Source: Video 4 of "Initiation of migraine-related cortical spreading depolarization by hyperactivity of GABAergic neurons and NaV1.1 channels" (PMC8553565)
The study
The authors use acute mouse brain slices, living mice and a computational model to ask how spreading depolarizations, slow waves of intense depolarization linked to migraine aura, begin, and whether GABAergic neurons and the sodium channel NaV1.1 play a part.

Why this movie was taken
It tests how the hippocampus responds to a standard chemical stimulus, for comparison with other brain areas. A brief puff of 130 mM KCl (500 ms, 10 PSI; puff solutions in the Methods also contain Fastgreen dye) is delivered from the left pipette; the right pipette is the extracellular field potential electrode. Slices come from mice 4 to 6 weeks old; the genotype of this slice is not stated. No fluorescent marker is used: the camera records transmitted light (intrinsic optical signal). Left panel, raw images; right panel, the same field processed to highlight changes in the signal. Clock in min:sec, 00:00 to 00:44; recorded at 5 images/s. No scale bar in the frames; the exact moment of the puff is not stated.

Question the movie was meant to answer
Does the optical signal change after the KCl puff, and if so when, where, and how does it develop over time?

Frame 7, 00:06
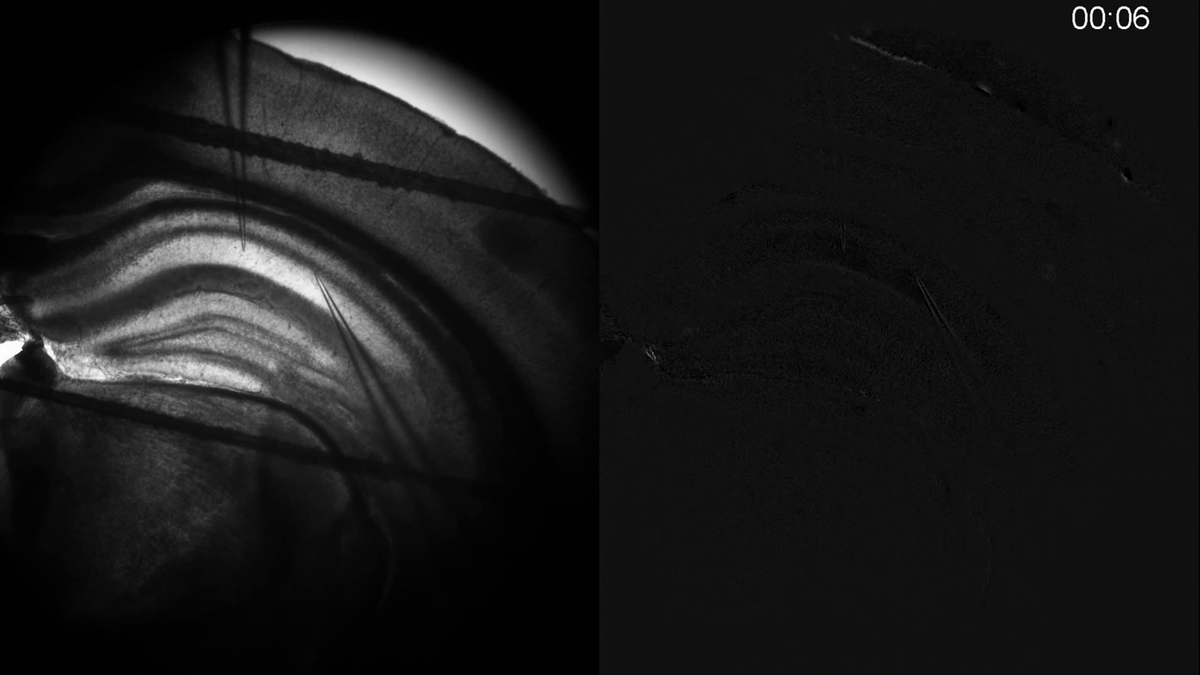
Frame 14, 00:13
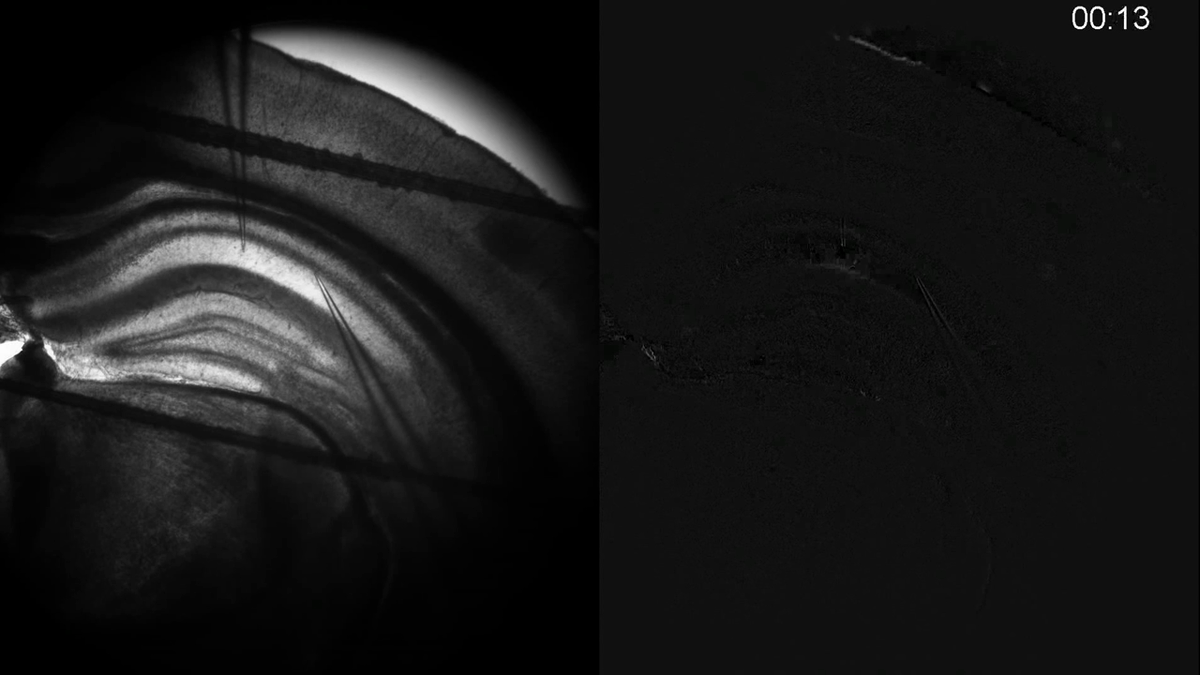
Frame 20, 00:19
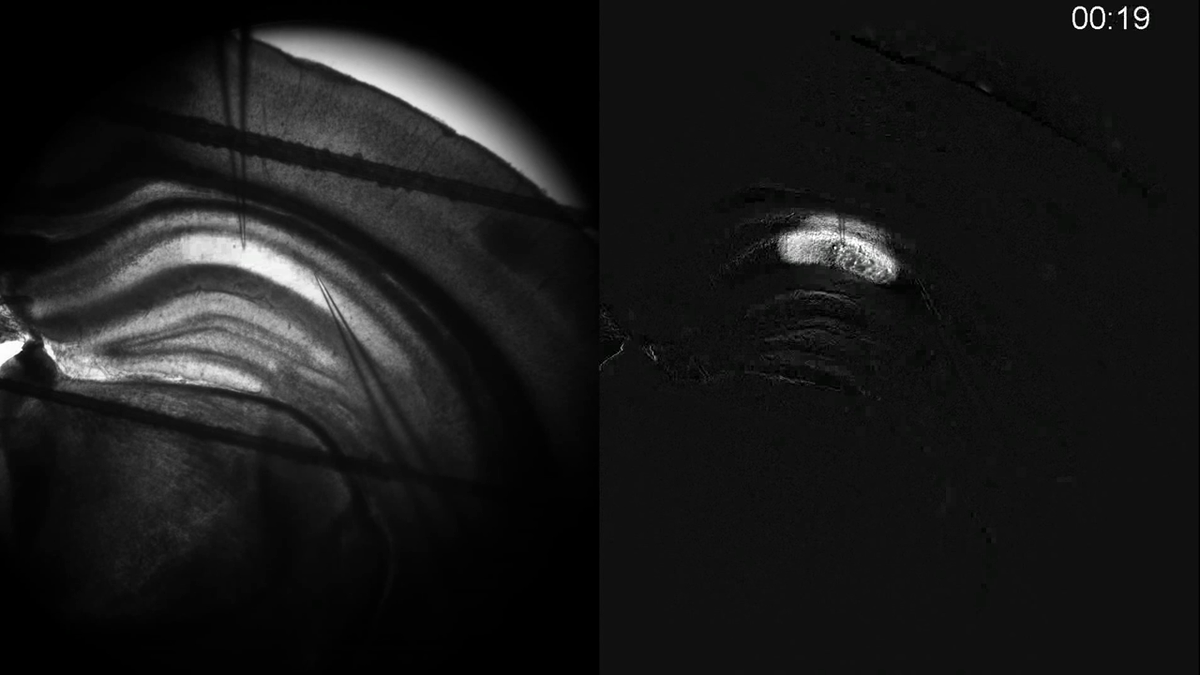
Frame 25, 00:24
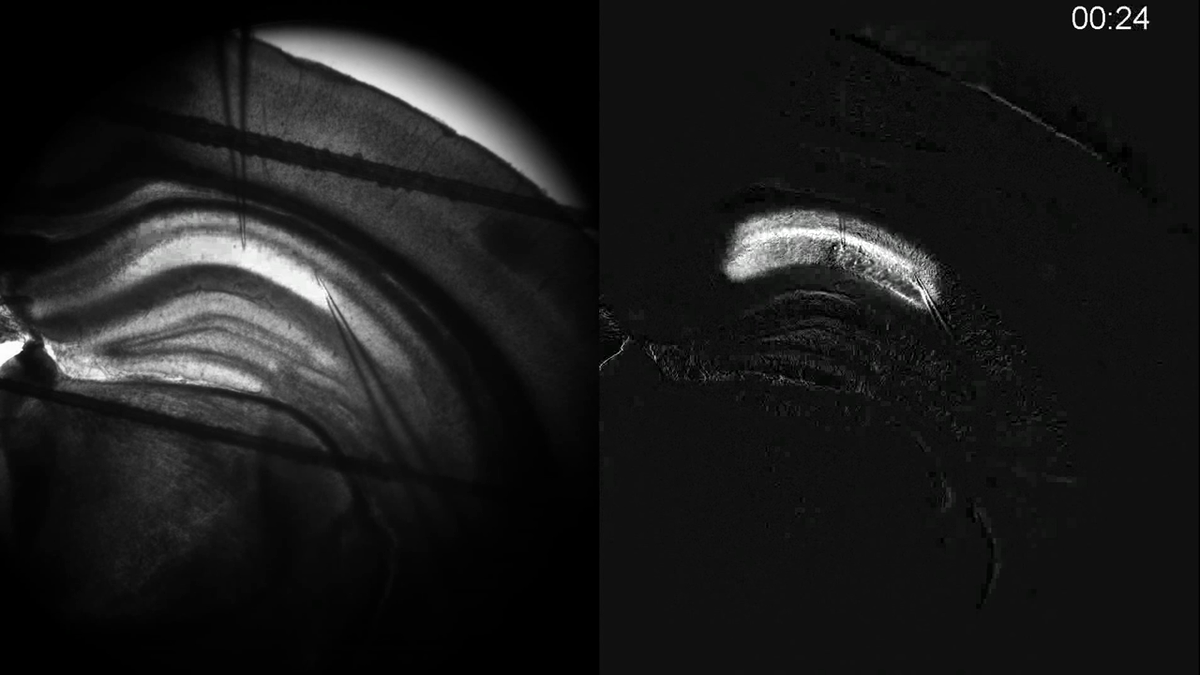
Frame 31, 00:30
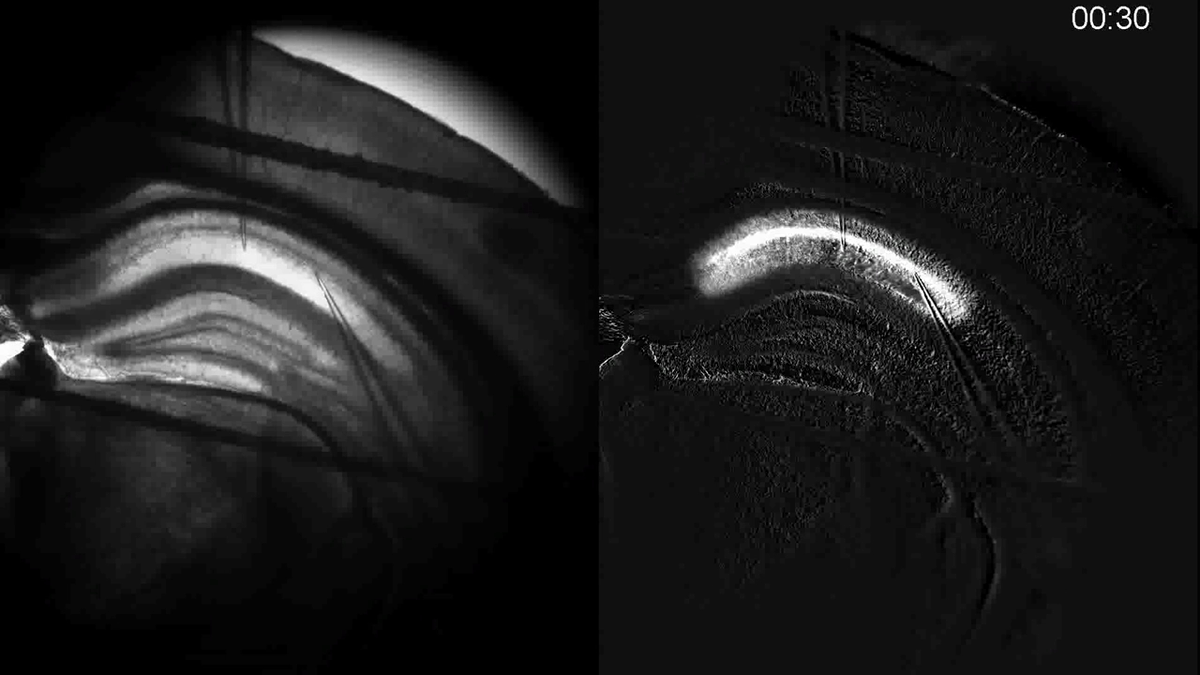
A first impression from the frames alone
Stratum oriens is recruited seconds after radiatum, and its lag shrinks as the wave travels. Radiatum brightens from 00:15 and oriens only from about 00:18, although both contain dendrites of the same pyramidal cells. Away from the puff the lag falls to about one to two seconds. A lag this long suggests that dendritic compartments cross threshold separately, either through slow diffusion of K+ and glutamate across the cell body layer or because basal dendrites have a higher threshold. The shrinking lag means the oriens front at first runs faster than the radiatum front, as expected if it is catching up to a coupled steady state.

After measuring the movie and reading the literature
Hippocampal wave reaches second layer seconds late
In the one hippocampal slice filmed, a potassium puff on one side of the nerve-cell bodies started a brightening wave that appeared on the other side about three seconds later, then one and a half to two seconds later farther away; the film cannot show whether the electrical wave itself or only the optical signal was late.

What could not be tested comes first. There is one hippocampal wave in one slice, puffed on one side. No laminar voltage, no puff into oriens and no repeat slice is available; 0 of 4 other movies opened has a CA1 wave.

Within that slice the observation holds, in 2 of 2 directions of travel. Brightening begins in stratum radiatum and appears in stratum oriens about 3 s later near the puff. By 45-60 px the lag is about 2 s. It then stays near 1.8-2.0 s on the left but keeps falling to 1.3-1.6 s on the right. Raw and processed panels agree at 30 and 50% thresholds. At 15% the shrinkage is lost near the puff, perhaps through a faint early oriens signal. Images were acquired once a second.

The first reader overlooked where the puff landed. The pipette ends in radiatum, 16 px below the cell-body midline. Radiatum leading is therefore expected. So is most of the shrinkage: a wave spreading from a point meets the neighbouring layer obliquely, so its front there seems fast (16-18 px/s against 9.5-12.7) without catching up.

Geometry does not explain everything. At uniform speed only 0.3-0.6 s should remain at 90-120 px, against about 1.3-2 s measured. Something adds a delay between radiatum and oriens. On the left it is concentrated at the cell-body layer and adjoining proximal radiatum; on the right it is more spread out.

What that something is stays open. A slow cell-body strip fits well (error 0.279 left, 0.393 right). But uniform spread plus a fixed delay of 1.2-1.5 s in the cell-body layer and oriens fits as well (0.297, 0.336, a check, with one extra parameter). A fixed delay could be ignition of oriens, crossing of the cell-body layer, or slower swelling after depolarization. This last test weakened my earlier preference for a slow strip. The reader's slow-transfer idea is possible; a higher basal threshold is neither shown nor excluded. A purely constant optical lag is refuted at the usual thresholds, but an optical delay added to geometry is not.

The paper shows this slice in Supplementary Figure S3D2 with one LFP trace and no layer timing; the passages read do not describe it. The nearest opened paper shows ischaemic waves led by cortical layer 4, with electrical proof (PMC5736969). What is left as new is a small one: a CA1 radiatum-to-oriens optical lag and its decline with distance, in one slice. Older CA1 laminar studies could not be read and may already contain it.

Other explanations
1. Geometry alone: explains 2.0-2.5 s of the 3 s and the fall. Against: 0.3-0.6 s predicted far out, 1.3-2 s measured in 2 of 2 directions. As sole cause: 0.1.
2. Slow cell-body strip: fitted 6 px/s against 10-13 outside; fits all but the right side as well as anything. Against: matched by a fixed delay; strip limits chosen after seeing the data. 0.35.
3. Slower or higher-threshold oriens: slow oriens alone fits worse (MAE 0.55/0.58), slow oriens plus cell-body layer 0.37/0.46. A fixed delay for igniting oriens fits better and is the same curve as a check. 0.2.
4. Optical delay with simultaneous or purely geometric depolarization: a constant lag at all distances is refuted, but fixed optical delay plus geometry fits. Only one field electrode. 0.3.
5. Clipping, scaling, compression: raw radiatum is near clipping and blocky, but both panels give similar times; both come from the same recording. Below 0.05.
6. Tilted slice or different depth of wave in the layers: untestable here.

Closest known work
Nearest opened: PMC5736969, anoxic depolarization in rat barrel cortex leads in layer 4 with delayed fronts above and below, optically and electrically. Same: one layer leads a travelling front. Differs: cortex, ischaemia, electrical proof. New here: only the CA1 radiatum-to-oriens lag after a radiatum puff and its decline with distance, in one slice.
PMC4206427 (opened): KCl puffs in CA1 radiatum of mouse slices with optical and DC recording; no oriens timing in passages read.
PMC8663723 (opened): hippocampal slice waves respect layer boundaries in dentate gyrus; no CA1 lag in passages read.
PMC3430631 (opened): hypoxic spreading depression optics in CA1; no lag found in passages read.
PMC13568529 (opened): CA1 neuron model, basal against apical vulnerability, not wave timing.
PMC12540463 (opened): no layer terms.
PMC6793239 (Basarsky 1998): not available.
Unread leads from memory: Aitken 1998, Herreras and Somjen 1993, Wadman 1992, Canals 2005.

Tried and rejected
Constant lag at all distances: rejected at 30-50% thresholds. Geometry alone: rejected by the far lag. My earlier preference for a slow strip over other delays: withdrawn after a check. A grid-path model that overestimated uniform-speed lag (0.9 s) was replaced. The 15% threshold is unreliable near the puff but is reported because it goes against the shrinkage. Cell-body onset was not used as a cause because its signal ramps slowly. Ten searches found no direct report; key older papers were not readable.

